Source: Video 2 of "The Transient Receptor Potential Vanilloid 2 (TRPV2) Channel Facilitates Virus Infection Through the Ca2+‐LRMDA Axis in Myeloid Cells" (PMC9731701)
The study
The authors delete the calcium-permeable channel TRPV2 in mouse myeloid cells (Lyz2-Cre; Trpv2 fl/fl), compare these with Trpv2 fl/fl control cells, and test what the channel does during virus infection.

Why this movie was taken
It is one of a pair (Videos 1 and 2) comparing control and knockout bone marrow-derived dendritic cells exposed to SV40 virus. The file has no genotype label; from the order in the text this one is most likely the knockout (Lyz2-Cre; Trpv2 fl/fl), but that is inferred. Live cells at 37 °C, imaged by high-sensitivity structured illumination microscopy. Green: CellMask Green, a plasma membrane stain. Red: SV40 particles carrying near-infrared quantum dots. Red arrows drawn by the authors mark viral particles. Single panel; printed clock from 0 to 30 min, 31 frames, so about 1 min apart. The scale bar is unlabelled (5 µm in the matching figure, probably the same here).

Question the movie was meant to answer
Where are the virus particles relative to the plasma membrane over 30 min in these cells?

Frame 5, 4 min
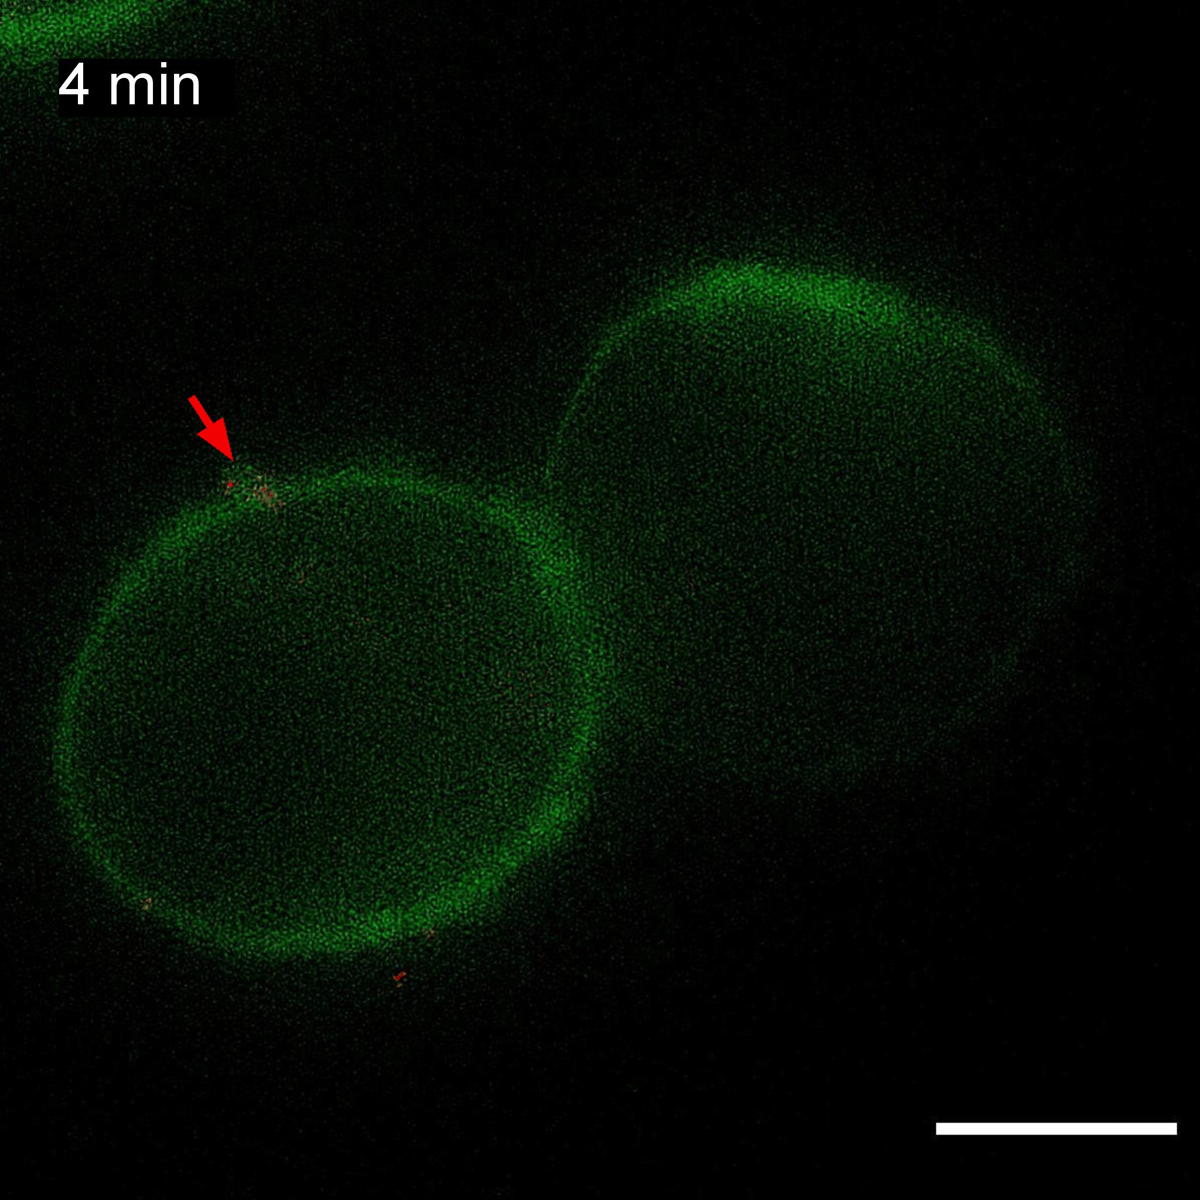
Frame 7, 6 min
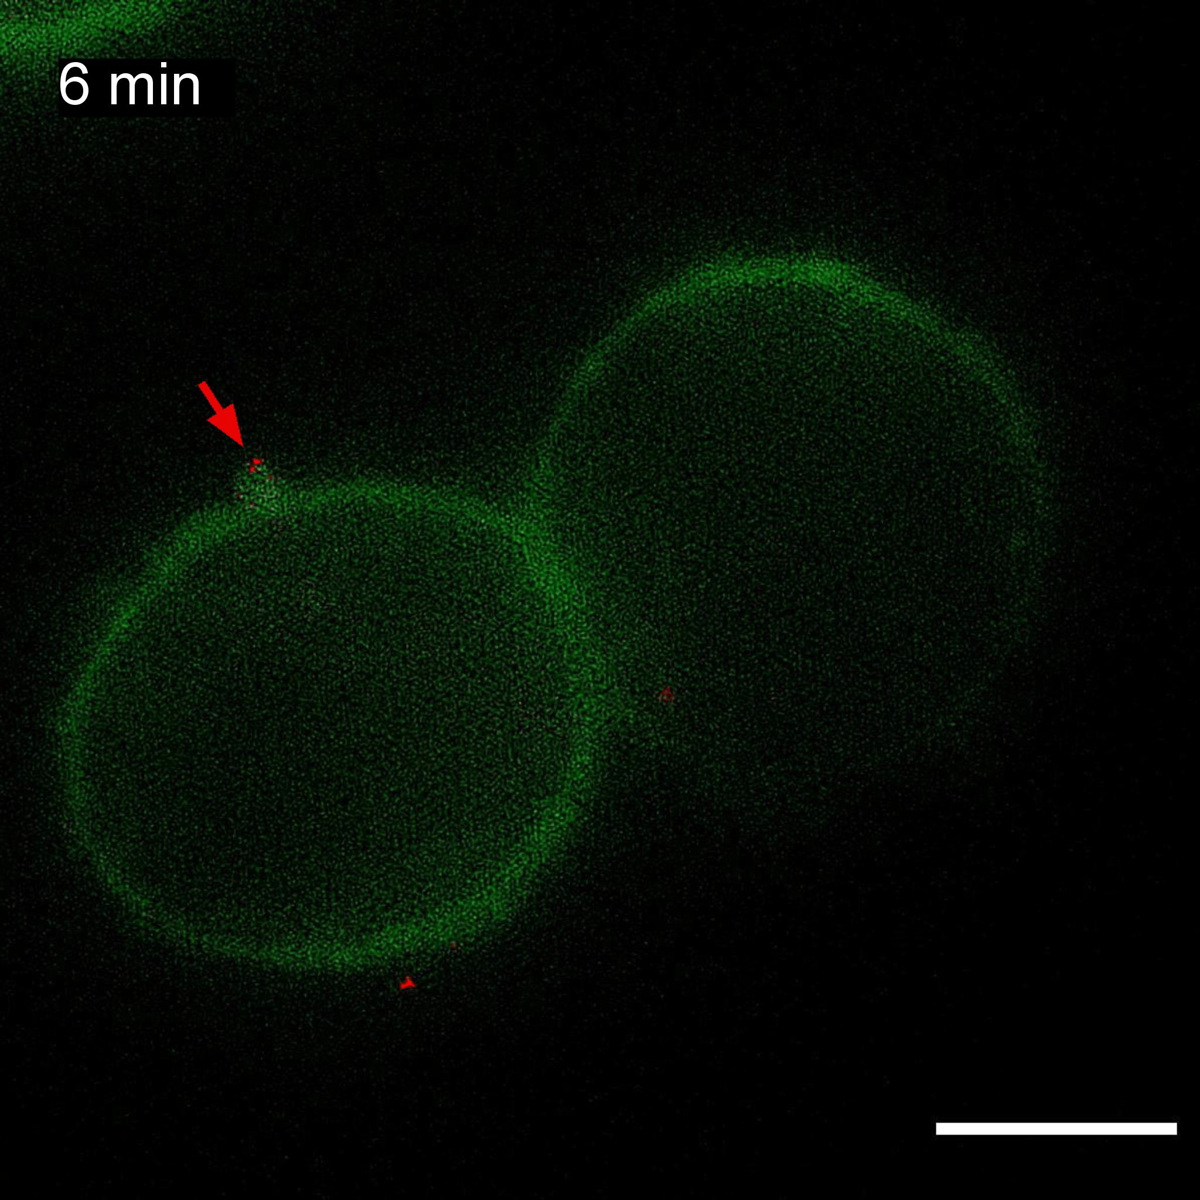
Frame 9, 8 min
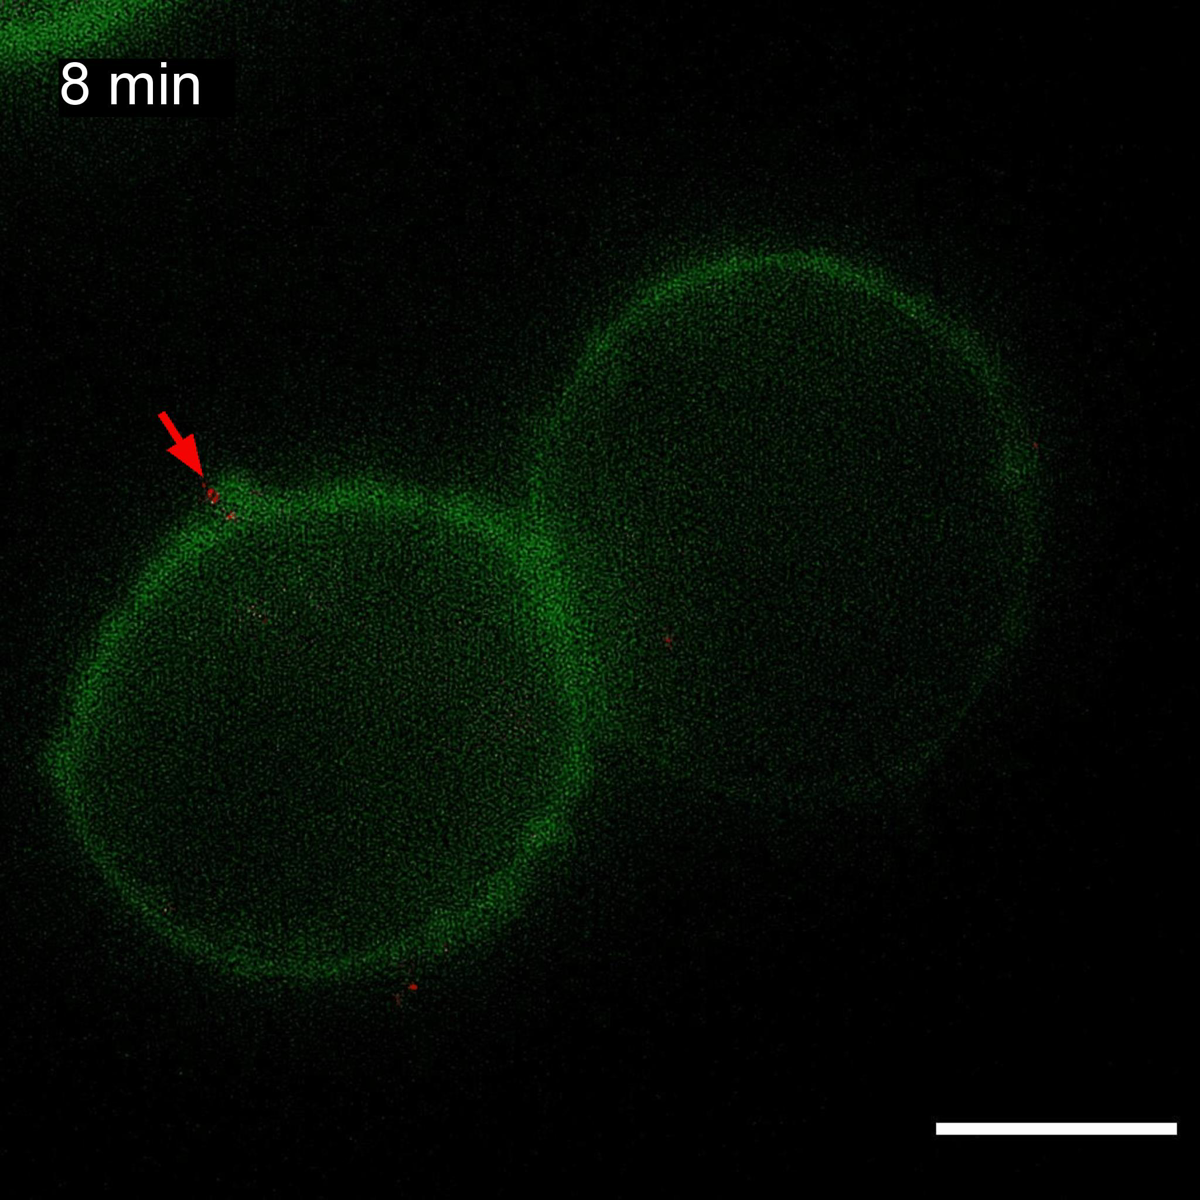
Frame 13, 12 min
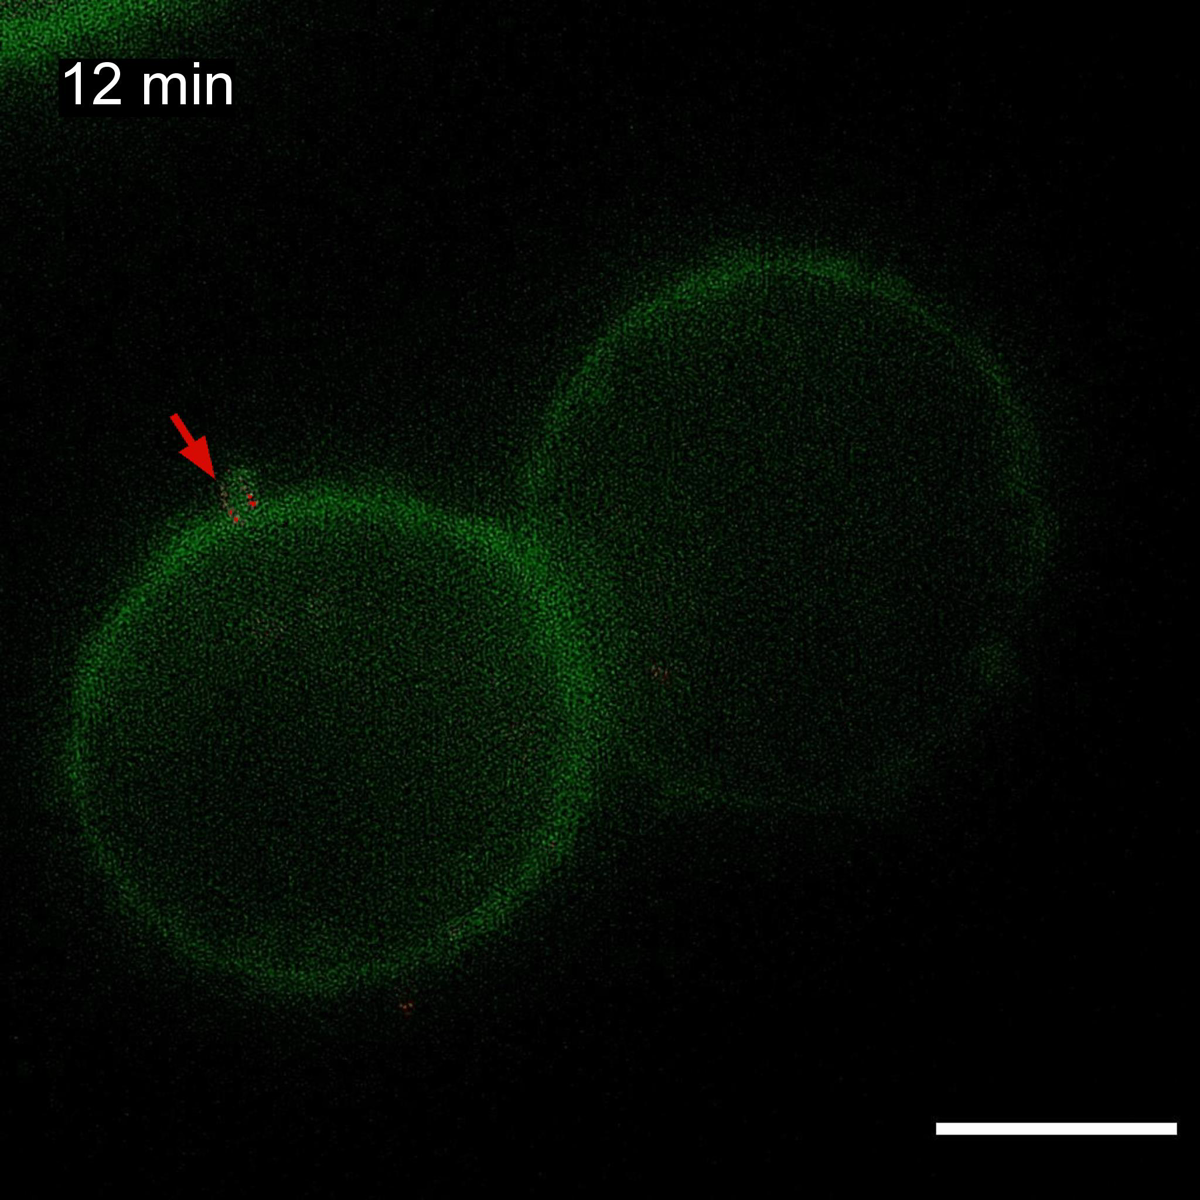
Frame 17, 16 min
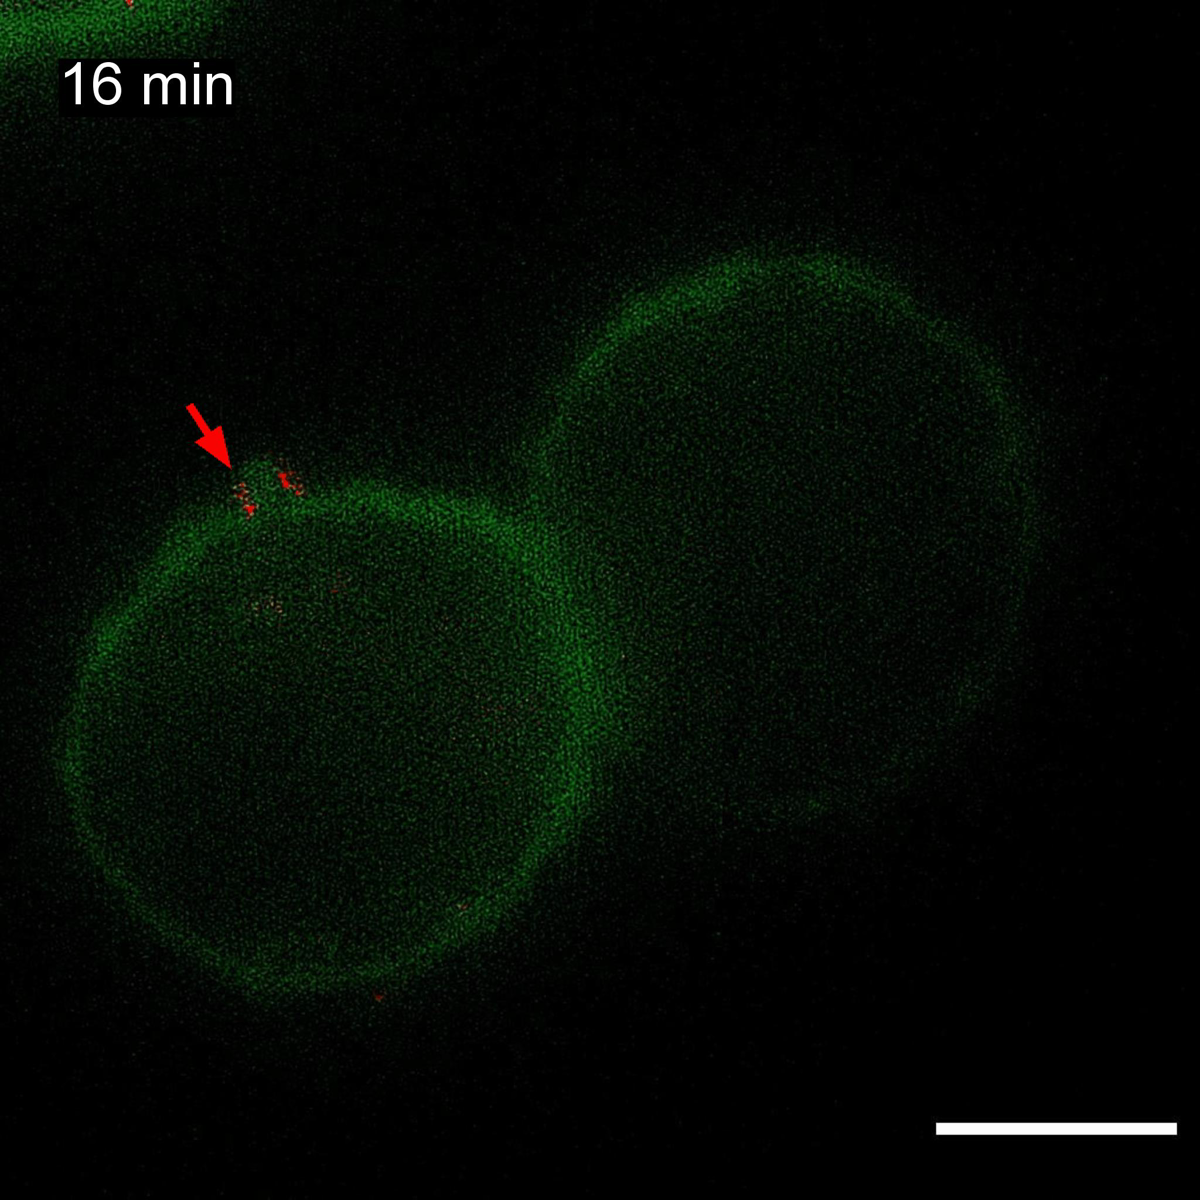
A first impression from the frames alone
A stained lobe grows exactly where virus was already bound and lasts over 20 min. Seen: virus is on a smooth rim at 0-3 min. CellMask bulges there by 4 min, forms a distinct rounded lobe by 11-12 min, and is a narrower stub at 30 min. No comparable lasting structure forms elsewhere on either cell. Established: ordinary blebs in other cells usually retract within a few minutes. Inference: clustered multivalent virus could locally weaken the cortex or trigger an outward protrusion or stalled engulfment that never closes. An adhering vesicle carrying virus is the main rival. This is one site in one cell, so causation is weak.

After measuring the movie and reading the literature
A lasting membrane bump beside bound virus particles
In one cell lacking the channel TRPV2, a roughly one-micrometre membrane bump sits beside attached SV40 for 29 of 30 minutes, but it appears in the same minute as the strong virus signal, is found at only 1 of 13 virus sites in six movies, and cannot be shown to be caused by the virus.

Missing first: the tests that could show cause, namely membrane continuity by bleaching recovery, depth imaging, an actin marker, virus-free and dot-only controls, and counts over many cells, cannot be run on these files. The one count available speaks against a general effect: 1 of 13 persistent virus sites in six movies carries a lasting lobe.

The bump itself is real. The stained membrane at the arrowed SV40 stands above its neighbours clearly in 30 of 31 frames, reaching 1.2-1.35 um above the fitted rim, and it is green where no virus signal lies. It survives masking of the drawn arrow, although the number of frames passing a local 0.4 um limit falls from 28 to 12 as the threshold is lowered. Fig. 5D shows this field as the knockout.

The reader's order does not hold. The rim is smooth only at 0 min. At 1 min stain outside it is already twice that of its neighbours, in the same step in which the virus signal jumps from 28 to 162 units. Virus and lobe may have formed, landed or come into the section together. The cell drifts and the neighbouring rim brightens over the next minutes, so some growth may be a change of section; persistence to 30 min cannot be. The last frame is the tallest, not a stub.

Comparisons go mostly against the virus as cause. The other long-lived particle on the same cell, followed in 22 frames, has no lobe, nor do 11 red sites in the other five movies; one Video 4 site passes in 5 frames at the lowest threshold. Virus-free bumps occur too: in Video 1 for 11 of 16 frames, more weakly in Videos 5 and 6, and by eye in Video 3, which the detector missed. In favour are the co-localisation, the length of persistence and faint virus on a smooth rim at 0 min.

The best reading is an ordinary protrusion carrying virus (45%), then an adhering virus-laden vesicle (25%), then a virus-elicited protrusion (18%). Equal fading of lobe and rim does not separate these.

The authors picture the lobe in Fig. 5D without comment in the passages read; Fig. S8D shows no comparable lobe. Blebs at entering virus are known for KSHV and vaccinia. What is left as new is a single event, in one cell, with no established cause: low interest.

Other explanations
1. Adherent vesicle or debris carrying SV40, about 25%. For: it arrives with the virus signal in one minute; red lies at base, side and tip; rounded with a neck in some frames. Against: nothing decisive. Lobe/rim brightness stays 0.57-0.90, but an equally bleaching vesicle would do the same. Needed test: FRAP continuity or 3D, cannot be run.
2. Virus-elicited protrusion or stalled engulfment, about 18%. For: co-localisation; persistence; faint red at a smooth rim in frame 1; reduced penetration in the knockout. Against: 1 of 13 virus sites; no resolvable order; virus-free bumps elsewhere; SV40 is reported to deform membrane beneath the virion for endocytosis (PMC3828148, abstract only). Needed tests: many virus and virus-free sites in both genotypes, actin marker, capsid and dot-only controls; cannot be run.
3. Light- or dye-induced bleb, about 8%. For: 488 nm excitation for 30-60 min. Against: one persistent lobe only. Needs an unexposed control.
4. Pure artefact (bleed-through, reconstruction, arrow overlay), about 4%. Against: green without red and survives arrow masking. Fine red flecks should not be trusted (striped smear, Video 4 frame 15).

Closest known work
Nearest opened: PMC3009604 (abstract passages returned), KSHV induces membrane blebs and bleb-associated macropinocytosis through c-Cbl and myosin IIA. Same: membrane lobes linked to virus entry. Differs: herpesvirus, endothelial cells, entry succeeds, controlled experiments.
PMC7885316 (opened): commentary on Mercer and Helenius 2008, vaccinia particles engulfed by cellular blebbing; the 2008 paper was not opened.
PMC2858709 (opened): vaccinia enters dendritic cells by macropinocytosis; no single-site lobe in the passages read.
PMC9731701 (source, opened): pictures the lobe without comment.
PMC3828148 (abstract only): SV40-GM1 binding deforms membrane under the virion.
PMC10933376 (abstract only): vaccinia-induced curvature on blebs.
Left as new: one lasting micrometre-scale lobe beside SV40 in one TRPV2-knockout cell, cause unknown. The search was limited.

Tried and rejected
- My first draft suggested the arrow might hide a lobe in frame 1. Rejected by arrow-masked measurement: frame 1 is smooth.
- My claim that the site is unique depends on threshold: virus-free bumps appear in Videos 1, 5 and 6, and the lobe's own count falls from 28 to 12 of 31 frames at the lowest threshold.
- The detector never flags the Video 3 lobe seen by eye at any of three thresholds, so it misses broad lobes, and zero counts are firm only for compact ones.
- Bars for Videos 4 and 6 were not detected; their heights use a nominal 300 px bar and are approximate.
- First outline fit gave no output; first all-movie script stopped, rerun in checks.
- Video 4 right-rim thickening is broad with some red nearby, not scored.
- Upper-cell sectors at 118-194 deg rejected as cell-cell contact.

